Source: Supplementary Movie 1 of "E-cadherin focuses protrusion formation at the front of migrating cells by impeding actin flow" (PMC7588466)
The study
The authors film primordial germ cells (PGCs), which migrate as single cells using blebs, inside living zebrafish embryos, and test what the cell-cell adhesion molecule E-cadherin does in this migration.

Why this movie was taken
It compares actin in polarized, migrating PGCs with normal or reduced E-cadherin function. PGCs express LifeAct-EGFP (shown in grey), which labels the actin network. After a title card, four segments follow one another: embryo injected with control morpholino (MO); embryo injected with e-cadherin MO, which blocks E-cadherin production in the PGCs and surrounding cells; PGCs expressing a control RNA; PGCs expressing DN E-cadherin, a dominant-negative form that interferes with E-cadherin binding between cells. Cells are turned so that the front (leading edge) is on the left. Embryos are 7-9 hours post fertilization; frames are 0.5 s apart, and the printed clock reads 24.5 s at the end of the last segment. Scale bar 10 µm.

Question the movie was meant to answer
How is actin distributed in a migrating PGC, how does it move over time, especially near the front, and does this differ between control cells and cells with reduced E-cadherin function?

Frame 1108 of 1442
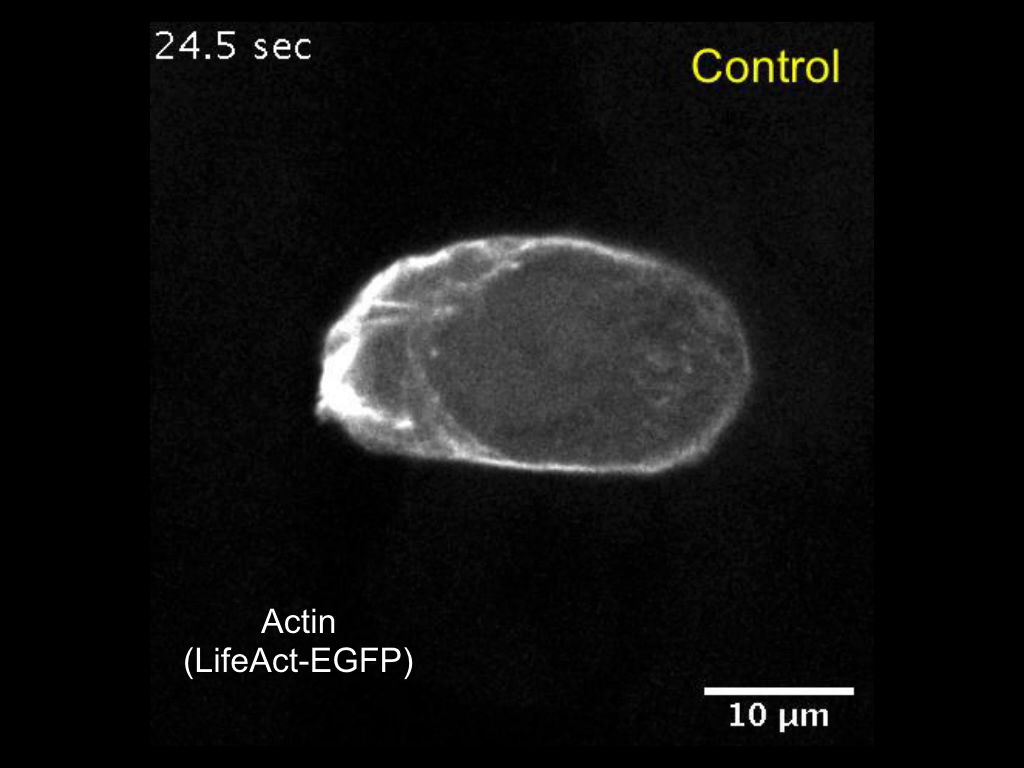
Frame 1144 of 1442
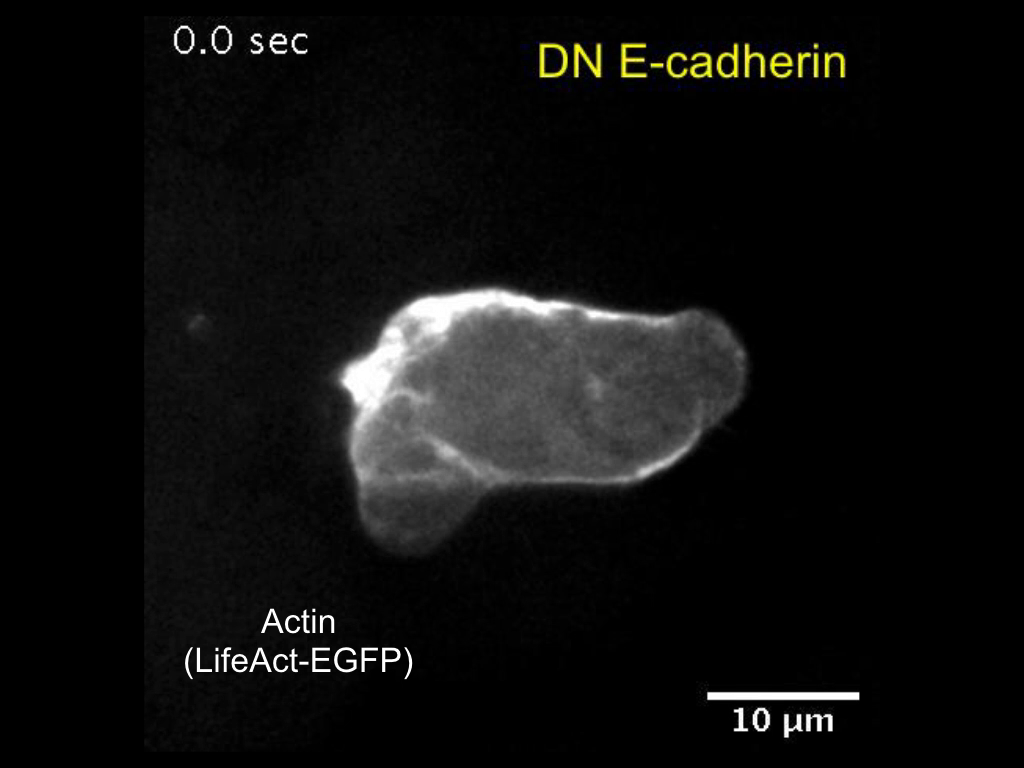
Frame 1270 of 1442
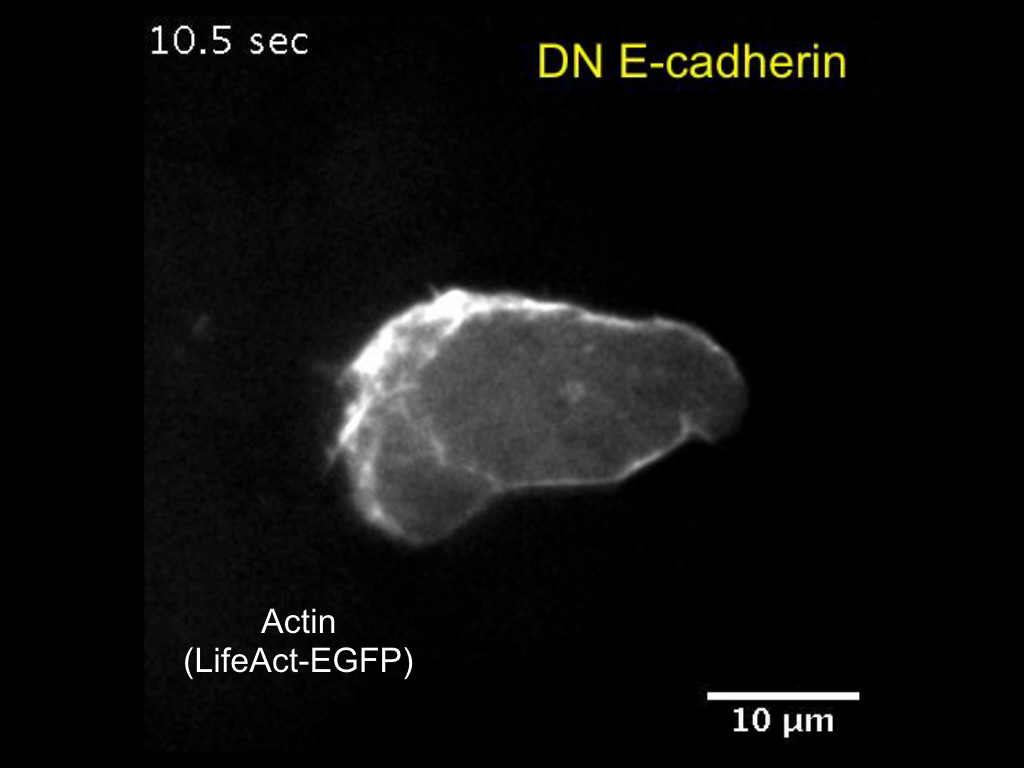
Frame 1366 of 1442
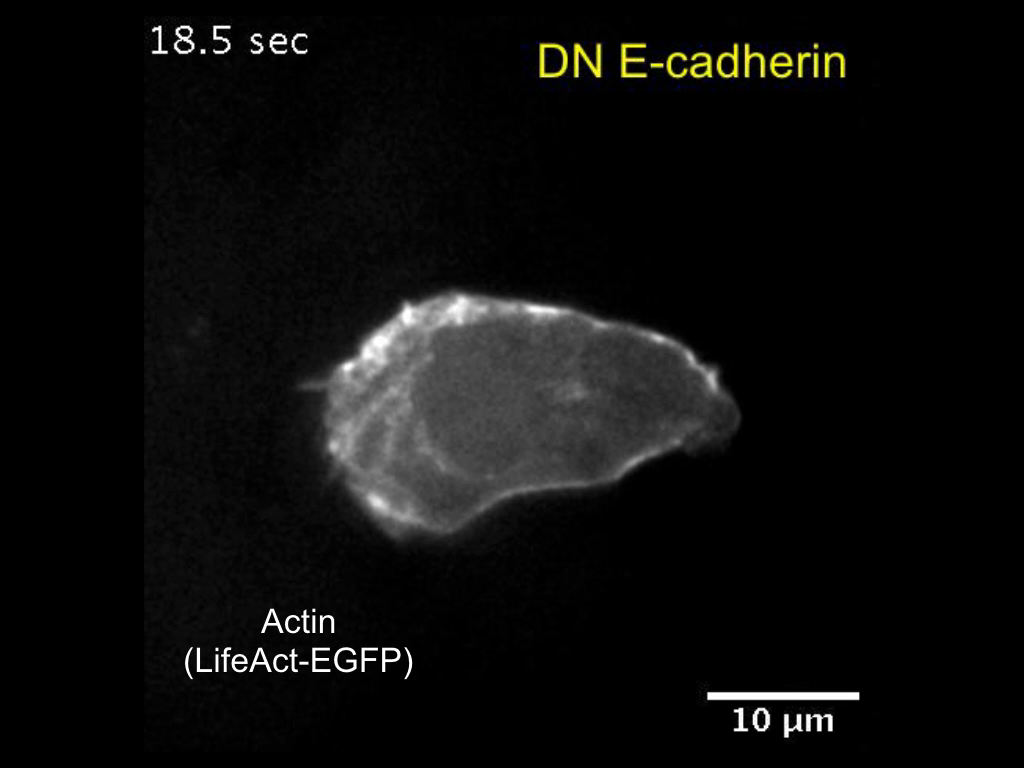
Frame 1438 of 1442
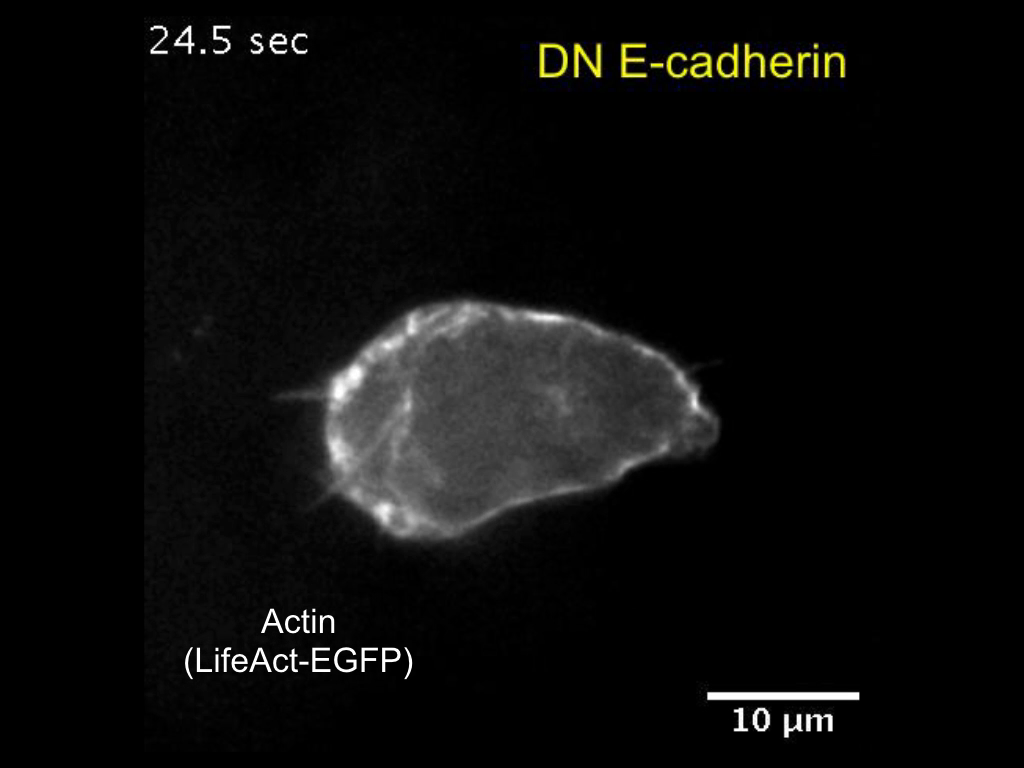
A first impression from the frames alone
The gap in the rear cortex seems to travel sideways round the back of the cell, like a slow circus bleb. The notes describe a knob that shrinks and retracts. In the frames it also relocates. One flank's cortex lengthens round the knob while the opposite flank's cortical end withdraws and hooks inward. The weakly lined protrusion ends up roughly 3-4 µm toward the second flank (estimated by eye), while the front outline shifts much less. Cortex advancing at one edge of a gap and receding at the other is how rotating ('circus') blebs move in other embryonic cells. A travelling rear gap could move the site of retraction and steer the tail. A swing of the whole rear or a tilt out of focus could look similar.

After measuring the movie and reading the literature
A bleb shifts sideways at a germ cell's rear
At the back of one migrating zebrafish germ cell with disturbed E-cadherin, a patch of membrane with little actin under it shifts sideways while actin fills in from one side, which may be a short, partial version of the "circus" bleb movement already known from other zebrafish embryo cells.

The rear of this one DN E-cadherin germ cell does change one-sidedly, but whether the gap itself travels cannot be settled, because the cell has no membrane marker and no depth information. At the start, cortical actin ends on both flanks of a weakly lined knob, and the lower end hooks inward. Over 24.5 s the rear tip moves 3.8 µm towards the lower flank, as the first reader estimated. The upper cortical edge moves 4.7 µm and the lower 2.9 µm.

Part of this is the cell moving. Its axis turns only about 3°, but the tail midline drops 1.6 µm. Against a bead in the upper cortex, the edge goes from 0.3 to 4.1 µm beyond it, and new bright cortex appears at 14 s. In body angle the lower edge stays at 8-13° while the upper ends at +2°, from -11° at 7-10 s. So one edge advances, but recession of the other is mostly tail retraction. Two results speak against a simple reading: from a fixed line the upper cortex does not lengthen, and the e-cadherin MO cell shows edge shifts of similar size without a knob.

The order of events is also less simple than described. For 10 s the upper edge recedes and the gap widens; at 10-14 s a dim bulge passes the hooked lower end while the upper edge advances; then gap and tail shrink. I read this as a partial circus-type bleb, at even odds, with one-sided healing of a fixed bleb as the main rival.

Movie 6 gives the stronger example. In a second DN cell, with membrane labelled, one rear bleb passes from about -68° to +19° in about 31 s, bare membrane leading and actin-lined cortex trailing. It is 1 of 6 weakly lined rear sectors; the other five stay put or move less. In Movie 5 one apolar cell shows a similar movement by eye. No travelling rear bleb was seen in three control cells, too few and too brief to give a rate.

The source paper counts rear blebs, links them to rear myosin and back retraction, and measures initiation angles rather than travel. Supplementary Figs 7b and 8c were read as text only. Diz-Muñoz and colleagues already describe zebrafish progenitor blebs propagating by asymmetric cortex assembly at the bleb neck. What remains new is only the setting: the tail of a polarized germ cell in vivo. Cause, dependence on E-cadherin and any steering of the tail are untested.

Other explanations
1. One-sided healing of a fixed rear bleb plus tail retraction, about 35%. For: lower edge static in body angle, gap closes. Against: dim membrane bulges beyond the lower end at 10-14 s.
2. Swing of the rear as sole cause, about 9%. For: midline at x=680 drops 24 px (1.6 µm), and 14 px at x=560. Against: the axis turns only about 3° and the upper edge moves 4.7 µm. Swing contributes about a third of that in any case.
3. Tilt or focus change, about 5%, not excluded: projected area falls 7%, 347 to 323 µm², though edges stay sharp.
4. Display or splice artefact, under 1%.

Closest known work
PMC2994655 (opened), Diz-Muñoz 2010: in isolated zebrafish prechordal plate cells with Lifeact-GFP and membrane RFP, some blebs 'propagated around the cell circumference by asymmetric assembly of the actin cortex at the bleb neck', called circus movements and cited there as previously described. Same: species, actin marker, one-sided cortex assembly. Left as new: only the setting, at the tail of a polarized PGC in vivo, 1 clear and 1 partial example.
PMC7588466 (opened, source): rear blebs counted; travel not described in passages read.
PMC9337749 (opened by keyword): bleb review; no circus match in returned passages.
PMC10110502, PMC6391022: seen in search only, not opened.

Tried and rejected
A contour at threshold 40 leaked into the dim knob at 8-10 s; replaced by threshold 24. Lab arc length shows no upper lengthening but depends on a line the cell moves past; beads and body angle were used as well. DN-specificity of a rear gap rejected, since the control MO cell has one. Automatic kymographs for the Movie 6 control were unreliable (brightness step near frame 390); only pictures were used. The start angle (-68°) of the Movie 6 bleb is approximate because its sector touches the ±90° window.

